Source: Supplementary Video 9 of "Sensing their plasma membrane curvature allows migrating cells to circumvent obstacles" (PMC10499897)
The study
The authors ask how fast-migrating immune-like cells steer through complex surroundings, and test the role of Snx33, a BAR domain protein (a family that binds curved membrane). They use human HL-60 cells differentiated with DMSO into motile, neutrophil-like cells, and compare wild type with a CRISPR/Cas9 Snx33 knockout.

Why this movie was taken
It is the microfluidic test in which cells have no choice of path. Cells migrate towards the chemoattractant fMLP in long, straight PDMS channels (3.13 µm high), each with a single 2 µm constriction. Left panel: wild type (wt); right panel: knockout (Snx33 -/-). Wide-field imaging, 20x objective; bright-field in grey, nuclei (Hoechst) in blue. The narrow segment across the middle of each channel is the constriction. The direction of the fMLP gradient is not marked. The printed clock runs from 0 to 91 min over 92 frames, so about 1 min per frame. Scale bar 10 µm.

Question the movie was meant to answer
How do wild-type and Snx33 knockout cells move along the channels and through the constriction, and do they differ?

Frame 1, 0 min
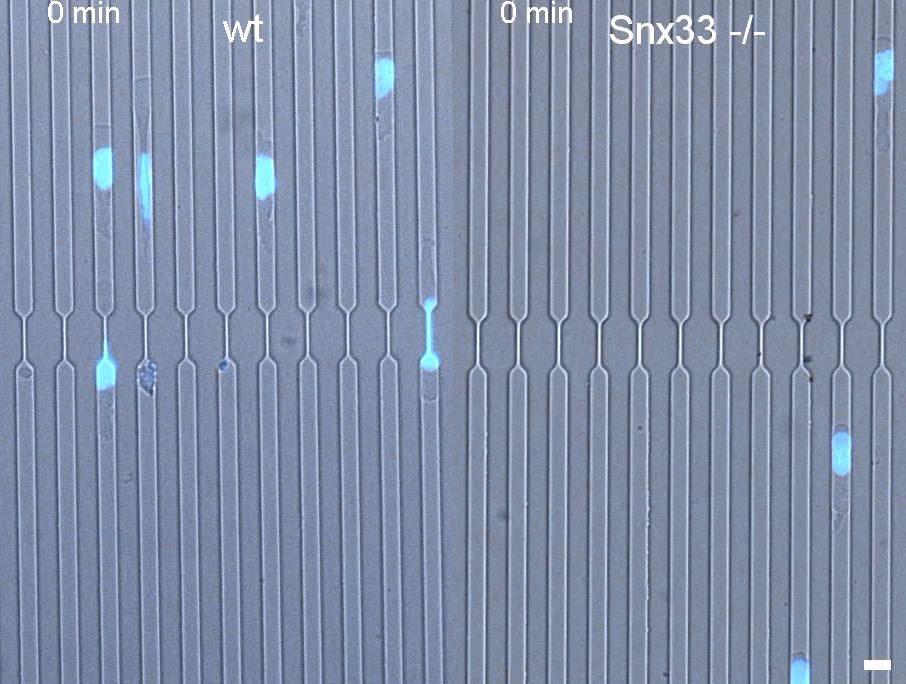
Neutrophil-like HL-60 cells crawl by amoeboid migration: actin polymerisation pushes the front, actomyosin contraction pulls in the rear, and fMLP receptors bias this polarity toward the attractant. In these channels the walls surround each cell and leave only one track, so the cell cannot choose a path. The 2 µm constriction adds a mechanical test, because the nucleus, the largest and stiffest organelle, must deform to pass. BAR proteins such as Snx33 bind curved membrane and can link its shape to actin assembly. Comparing genotypes here asks whether losing Snx33 impairs basic propulsion and squeezing, separately from steering.

Both genotypes have already entered the channels and fill their width as elongated plugs, with Hoechst-stained nuclei moulded by the walls and cytoplasm extending well beyond them. Two wild-type cells are engaged with constrictions: one nucleus is stretched into a dumbbell with a lobe at each end, and another has most of its mass on one side with a thin strand still in the neck. Wild-type nuclei can therefore deform strongly. The three visible knockout nuclei all lie in wide segments, so their squeezing is untested so far. One still image cannot give direction or speed, and the unequal cell numbers may simply reflect loading.

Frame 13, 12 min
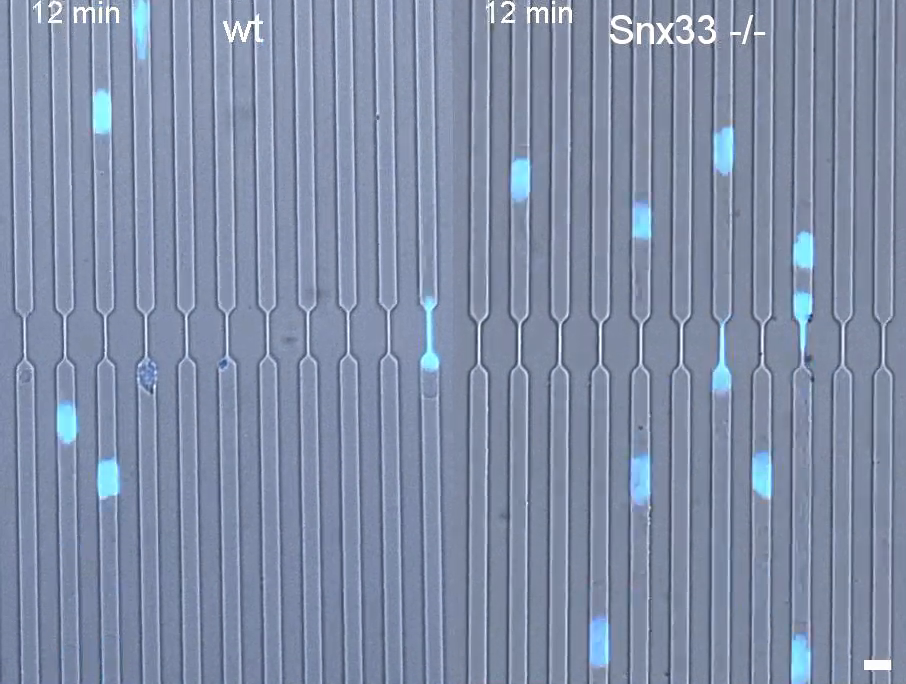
Cells of both genotypes now show a common heading, almost always from the lower to the upper segment, so the fMLP source probably lies on the upper side. Snx33-knockout cells clearly propel and squeeze: five nuclei that started below the necks have cleared them, most occupying the neck for only a few minutes, and two more are partway through. Each nucleus thins into a strand, forms lobes on both sides, then regains its plug shape, so losing Snx33 does not block nuclear deformation.

The wild-type nucleus caught entering at 0 min took longer, over 6 min, and then moved on. The other engaged wild-type nucleus has stayed a dumbbell throughout; it may be stalled, with too little net traction or rear contraction to pull the rest through, or unhealthy. One wild-type cell slid back toward the neck before advancing, so polarity or grip can slip even on a single track. With so few wild-type transits, faster knockout passage is only a hint.

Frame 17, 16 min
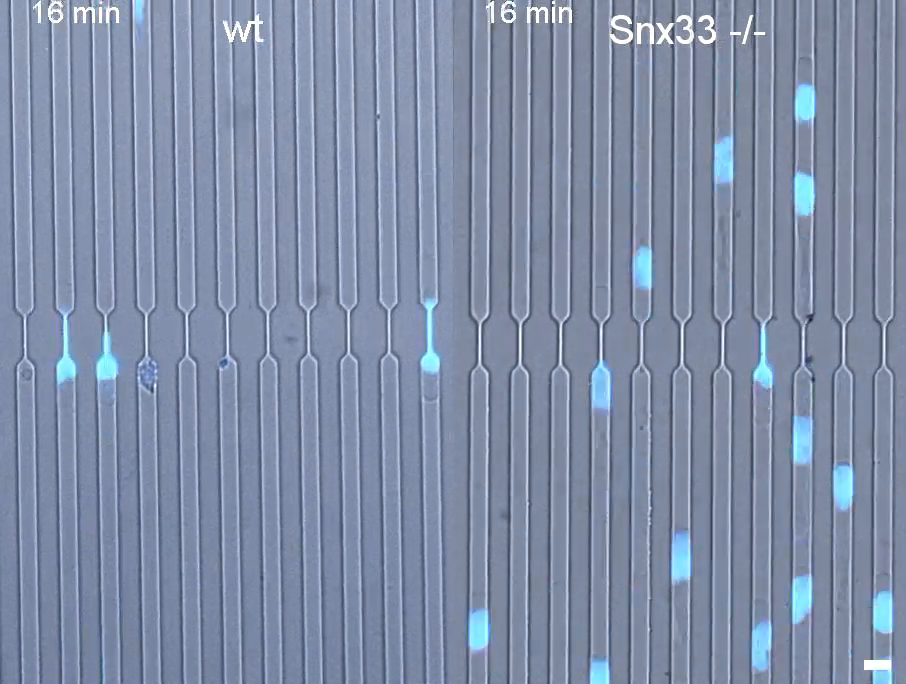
Both genotypes now bring fresh cells to the constriction, and the rate-limiting step looks like feeding the nucleus into the neck. On the approach, wild-type and Snx33-knockout cells advance at a similar pace, roughly 20–35 µm per minute, so propulsion seems intact without Snx33. Two wild-type nuclei then brake at the entrance and push strands into the neck, one already spanning it, while their bulk stays below. Probably the front pulls and rear actomyosin contraction squeezes until enough nucleus passes for the rest to follow.

Knockout nuclei vary: two already in the neck finish clearing it, a third goes from entrance to exit in about 2 min, but a neighbour entering at 14 min is still threading through, much like the wild-type pair. That weakens the hint of faster knockout passage. The long-stuck wild-type dumbbell has not moved. Another wild-type cell, already past its neck, slipped back for about 2 min before recovering.

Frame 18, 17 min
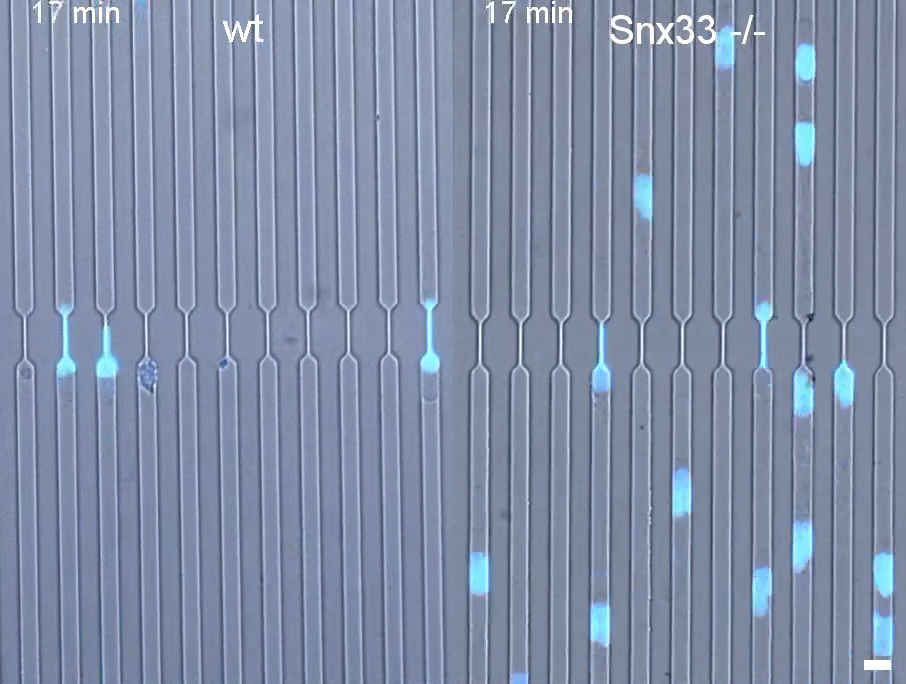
Nuclear transfer through the neck looks slow to start, then quick once enough nucleus is across. In the Snx33-knockout cell that entered at 14 min, the lower bulk has emptied within this minute: the nucleus is now a lobe beyond the exit trailing a strand in the neck. Probably rear actomyosin contraction pushes while the front pulls, and the widening exit lets the nucleus re-expand. A second knockout nucleus, still blunt at the entrance at 16 min, now sends a strand along most of the neck, and a third has just arrived with its tip inside.

The two recent wild-type arrivals move the same way but more slowly. One has formed a small upper lobe as its lower bulk shrinks; the other's strand lengthens only slightly. The old dumbbell is unchanged. This fits faster knockout passage, but on very few cells. In open segments, knockout nuclei advance about 14–42 µm per minute, a wider range than I gave earlier, so propulsion persists without Snx33.

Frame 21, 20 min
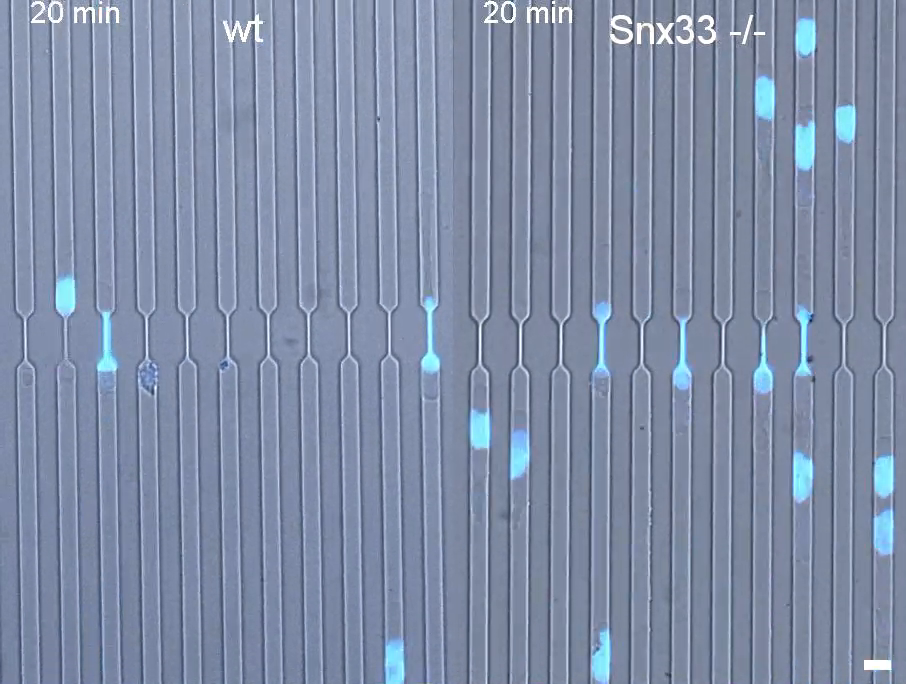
Snx33-knockout cells cross the neck at very different speeds, so a slow squeeze is not specific to wild type. The knockout nucleus with only its tip inside at 17 min is past the exit by 18 min, then re-expands and moves off at roughly 25–40 µm per minute. Another, blunt at the entrance at 16 min, still has a strand in the neck, though most of its lower bulk has now passed. A third has a lobe at both ends within about 2 min of entering, and two newcomers are threading in.

One wild-type nucleus completes its transit: its lower bulk drains by 19 min and it becomes a compact plug above the neck by 20 min. Its neighbour's strand only now spans the neck, and the old dumbbell is unchanged. Nuclear size, stiffness or contractile force probably varies between cells.

A knockout cell queued behind the slow one also slides backward about 20 µm, so backsliding occurs without Snx33 too.

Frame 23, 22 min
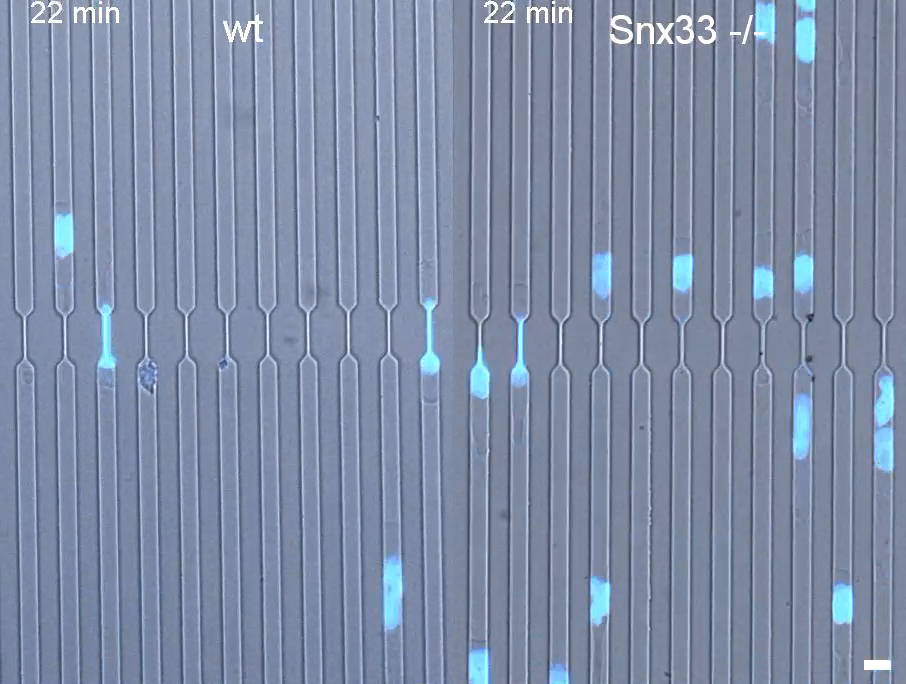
The Snx33-knockout cells complete a burst of transits, showing again that the nucleus passes quickly once its bulk starts to feed through. All four nuclei in necks at 20 min, including the slow one, are re-expanded plugs above the exit by 22 min. Two of them still had most of their mass below the neck at 20 min; within a minute that mass had moved into the strand and an upper lobe. Probably, as the lower bulk shrinks, resistance falls and rear contraction and front traction can expel the rest. Two further knockout nuclei reach the entrance by 21 min and by 22 min have strands in the neck, one spanning it.

The slow wild-type nucleus has gained only a small upper lobe, with its bulk still below, and the old dumbbell is unchanged. The wild-type nucleus that cleared earlier moves on at about 11 µm per minute, and a new wild-type cell approaches at about 15, so wild-type propulsion persists. The contrast strengthens the hint of faster knockout squeezing, but it rests on very few wild-type transits.

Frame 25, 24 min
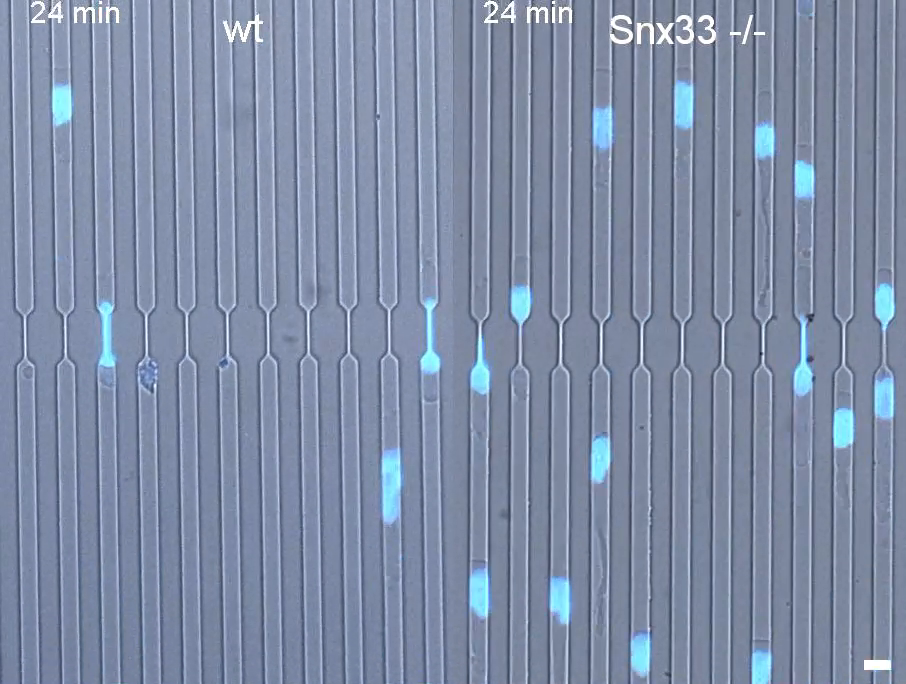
Snx33-knockout nuclei keep passing the neck quickly, while the two engaged wild-type nuclei barely move. One knockout nucleus with a strand spanning the neck at 22 min is a plug above the exit by 24 min. Another goes from the entrance to beyond the exit in about 2 min, with a second cell close behind. The follower might help push, but other knockout cells cross unaided. A third knockout nucleus arrives at 23 min and has a strand through the neck by 24 min, with its cell front already past the exit, so cytoplasm leads and the nucleus follows.

Entry is not always one-way: one knockout strand appears to withdraw at 23 min and then re-enter, probably as elastic nuclear recoil briefly beats traction and rear contraction.

The slower wild-type nucleus keeps its small upper lobe and lower bulk, and the old dumbbell is unchanged. The freely moving wild-type cells speed up to about 20–24 µm per minute, overlapping the knockouts' roughly 14–33. Any difference therefore lies more in squeezing than propulsion, though two stalled nuclei cannot establish it.

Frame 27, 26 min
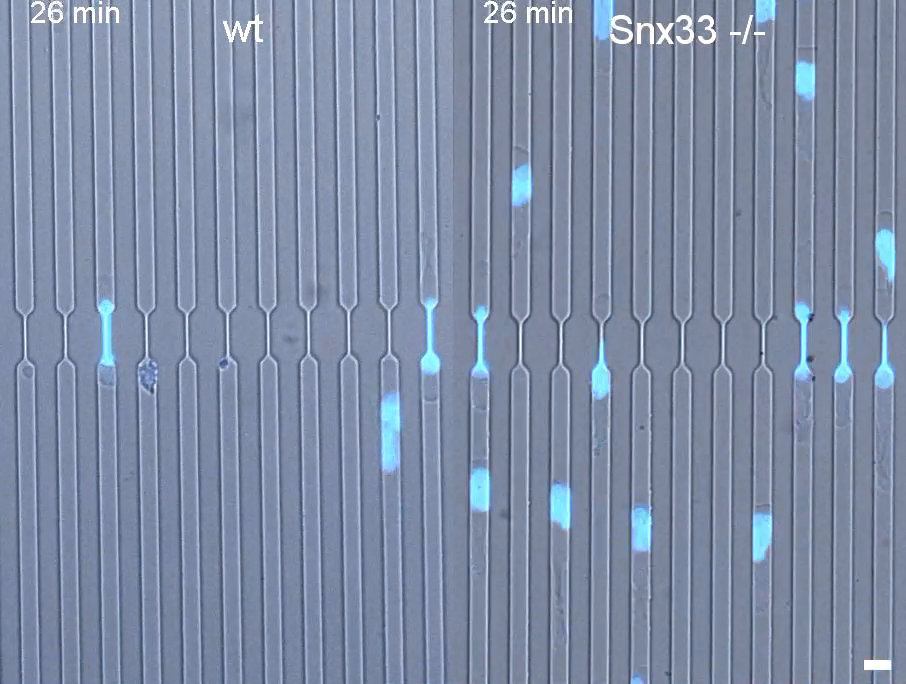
Snx33-knockout cells are now loading their nuclei into the necks, and transit is gradual even for them: five are engaged at 26 min and none has cleared within this interval. The nucleus that reached its neck at 23 min moves mass steadily from lower bulk to upper lobe. The one that had briefly withdrawn now spans its neck with lobes at both ends, so the recoil was only temporary. A neighbour goes from open channel to this dumbbell stage in about 2 min. Another arrival has only a strand inside, yet its cell front already shows above the exit, fitting cytoplasm-led entry.

The two engaged wild-type nuclei now differ. The one in its neck since about 15 min is draining slowly: its upper lobe grows from about 22 to 27 µm² while its lower bulk shrinks from 20 to 16, so traction and contraction are winning, only slowly. The dumbbell present since 0 min shows no net transfer, probably because nuclear resistance still balances those forces. A free wild-type cell leaves the field at about 24 µm per minute, while the approaching one slows to about 10; knockouts on approach make about 12–30. The clearest contrast remains progress within the neck, still with only two wild-type examples.

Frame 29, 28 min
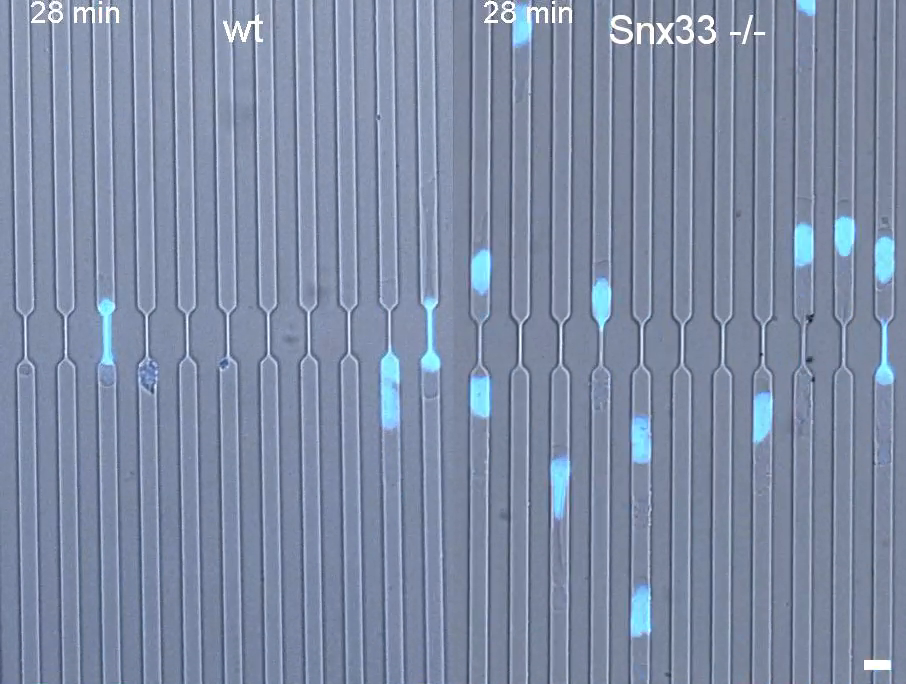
Four of the five engaged Snx33-knockout nuclei now clear or nearly clear the neck, so the slow loading at 26 min was a phase of transit, not a block. One dumbbell is fully through by 27 min. Two others first drain their lower bulk, then become plugs above the exit. The fourth goes from strand to dumbbell to an upper lobe with a short tail. Rear cytoplasm still trails below some necks, leaving rear actomyosin well placed to push. Once free, two nuclei move at about 20–25 µm per minute.

The fifth keeps a thin strand with its bulk below. The cell ahead has stalled just beyond its exit, which may hold up its front.

A wild-type nucleus reaches its entrance by 27 min and stays blunt there at 28 min. It is about 28 µm long against roughly 16 µm for most nuclei of either genotype, or possibly two abutting, so size could contribute to any delay. The wild-type nucleus engaged since about 15 min goes on draining slowly, its upper lobe now more than twice its lower bulk, while the dumbbell present since 0 min does not change.

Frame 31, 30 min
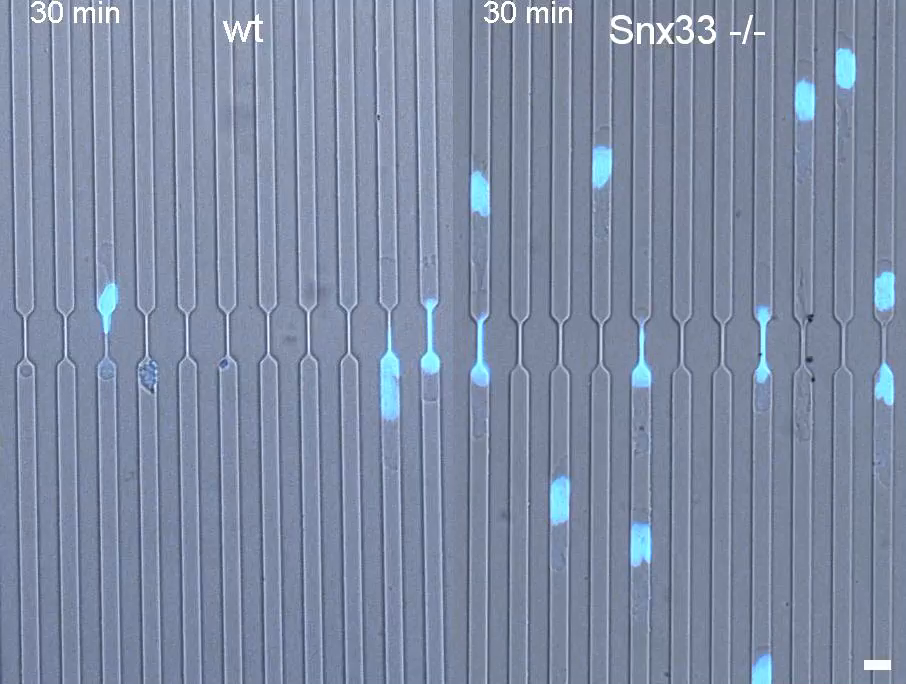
A slow wild-type nucleus completes its squeeze: the one in its neck since about 15 min has only a small lower remnant at 29 min, then by 30 min is mostly an upper lobe with a short tail. Its cell front extends beyond the exit. Its lower bulk had been draining since about 20 min, so this last step resembles the quick finish seen in knockout nuclei: probably resistance falls as the final bulk enters the neck, and traction and rear contraction expel the rest. The dumbbell trapped since 0 min is a different cell and stays put. The long wild-type nucleus now feeds a strand into its neck while its front shows above.

Three new Snx33-knockout nuclei load quickly, two reaching strands through the neck and one a dumbbell. But the fifth from 28 min pulls fully back out, as the cell ahead slides about 13 µm back toward the exit. Probably that neighbour blocks or pushes against its front, letting nuclear recoil win. Cleared knockouts travel at roughly 15–32 µm per minute, so crowding, not lost propulsion, may explain this failure.

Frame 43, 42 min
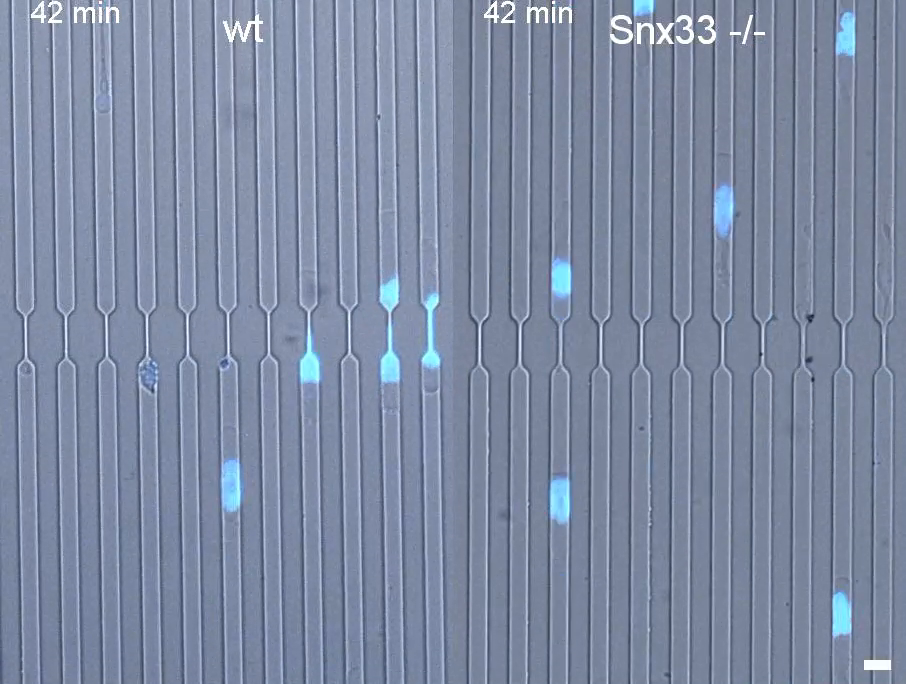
Snx33-knockout cells keep clearing the constriction. About ten of their nuclei complete transit during these 12 min, most within 2–4 min of reaching the neck and one in about 6 min, so no knockout nucleus is in a neck at 42 min. The nucleus that had recoiled re-enters once the cell ahead advances, then clears and presses against it before both travel on. That supports crowding as the cause of its failure.

Only one wild-type nucleus clears: the one released at 30 min, which leaves at about 13–21 µm per minute, so its motor machinery survived a squeeze of about 15 min. The long wild-type nucleus has needed about 14 min to move roughly half its mass across. From 40 min a gap within the neck sets its upper part off from the rest inside one cell outline, so it is probably deeply lobed or a pair of nuclei. Its neighbour, the dumbbell present since 0 min, begins to yield after about 37 min, its lower bulk shrinking by roughly 40% as its upper lobe grows. A new wild-type cell approaches at about 21 µm per minute and is now feeding a strand in.

Open-channel speeds overlap (wild type about 13–23, most knockouts 11–31 µm per minute), so the difference lies in the neck. Altered front protrusion, rear contraction, or nuclear size or stiffness could explain it; wild-type transits remain few.

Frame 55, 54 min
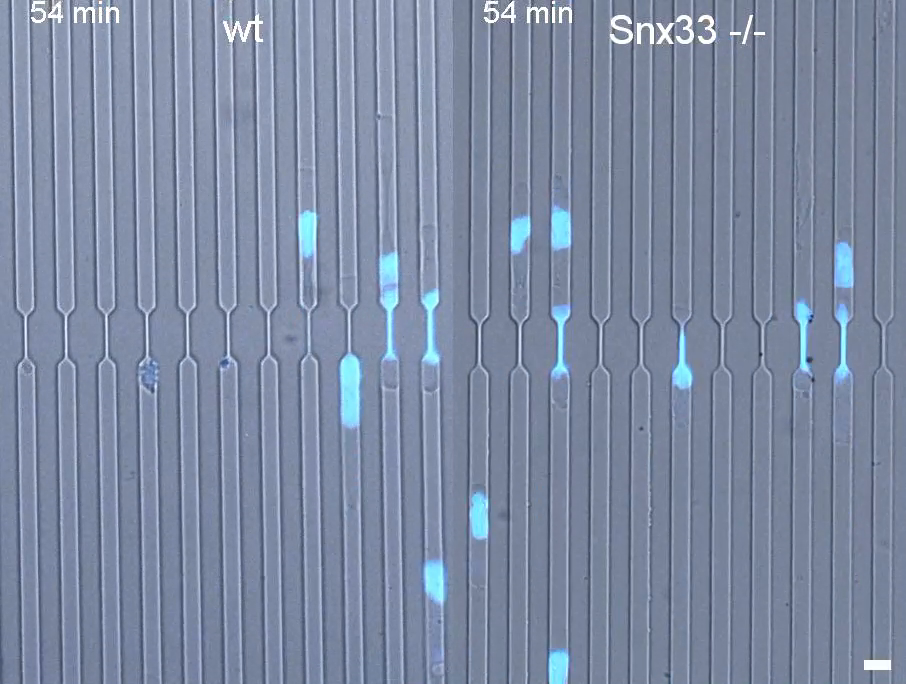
Wild-type cells now show that they too can cross quickly, so squeezing times in the two genotypes overlap. One wild-type nucleus reaches the entrance by 44 min, spans the neck by 46 min and is well clear by 50 min, leaving at about 30–40 µm per minute. Another, feeding a strand in at 42 min, passes through a long dumbbell stage and clears only by about 53 min. The long wild-type nucleus has moved most of its mass across, still with a gap near the exit that fits two lobes or two nuclei. Its neighbour keeps draining very slowly: its upper lobe is now about four times its lower bulk. A further long wild-type nucleus reaches its entrance at 54 min.

Four Snx33-knockout nuclear bodies clear, most within about 2–4 min. One of them leads a long, notched nucleus of about 30 µm that splits into two bodies while crossing; the second follows and is a dumbbell at 54 min. A different knockout nucleus waits blunt at its entrance from 44 min, enters at 48 min and is still a dumbbell at 54 min. The cell ahead of it stalls, then slides back nearly 30 µm, probably obstructing its front or leaving it less room, though intrinsic resistance could contribute. Faster knockout passage remains a tendency, shaped by crowding and cell-to-cell variation.

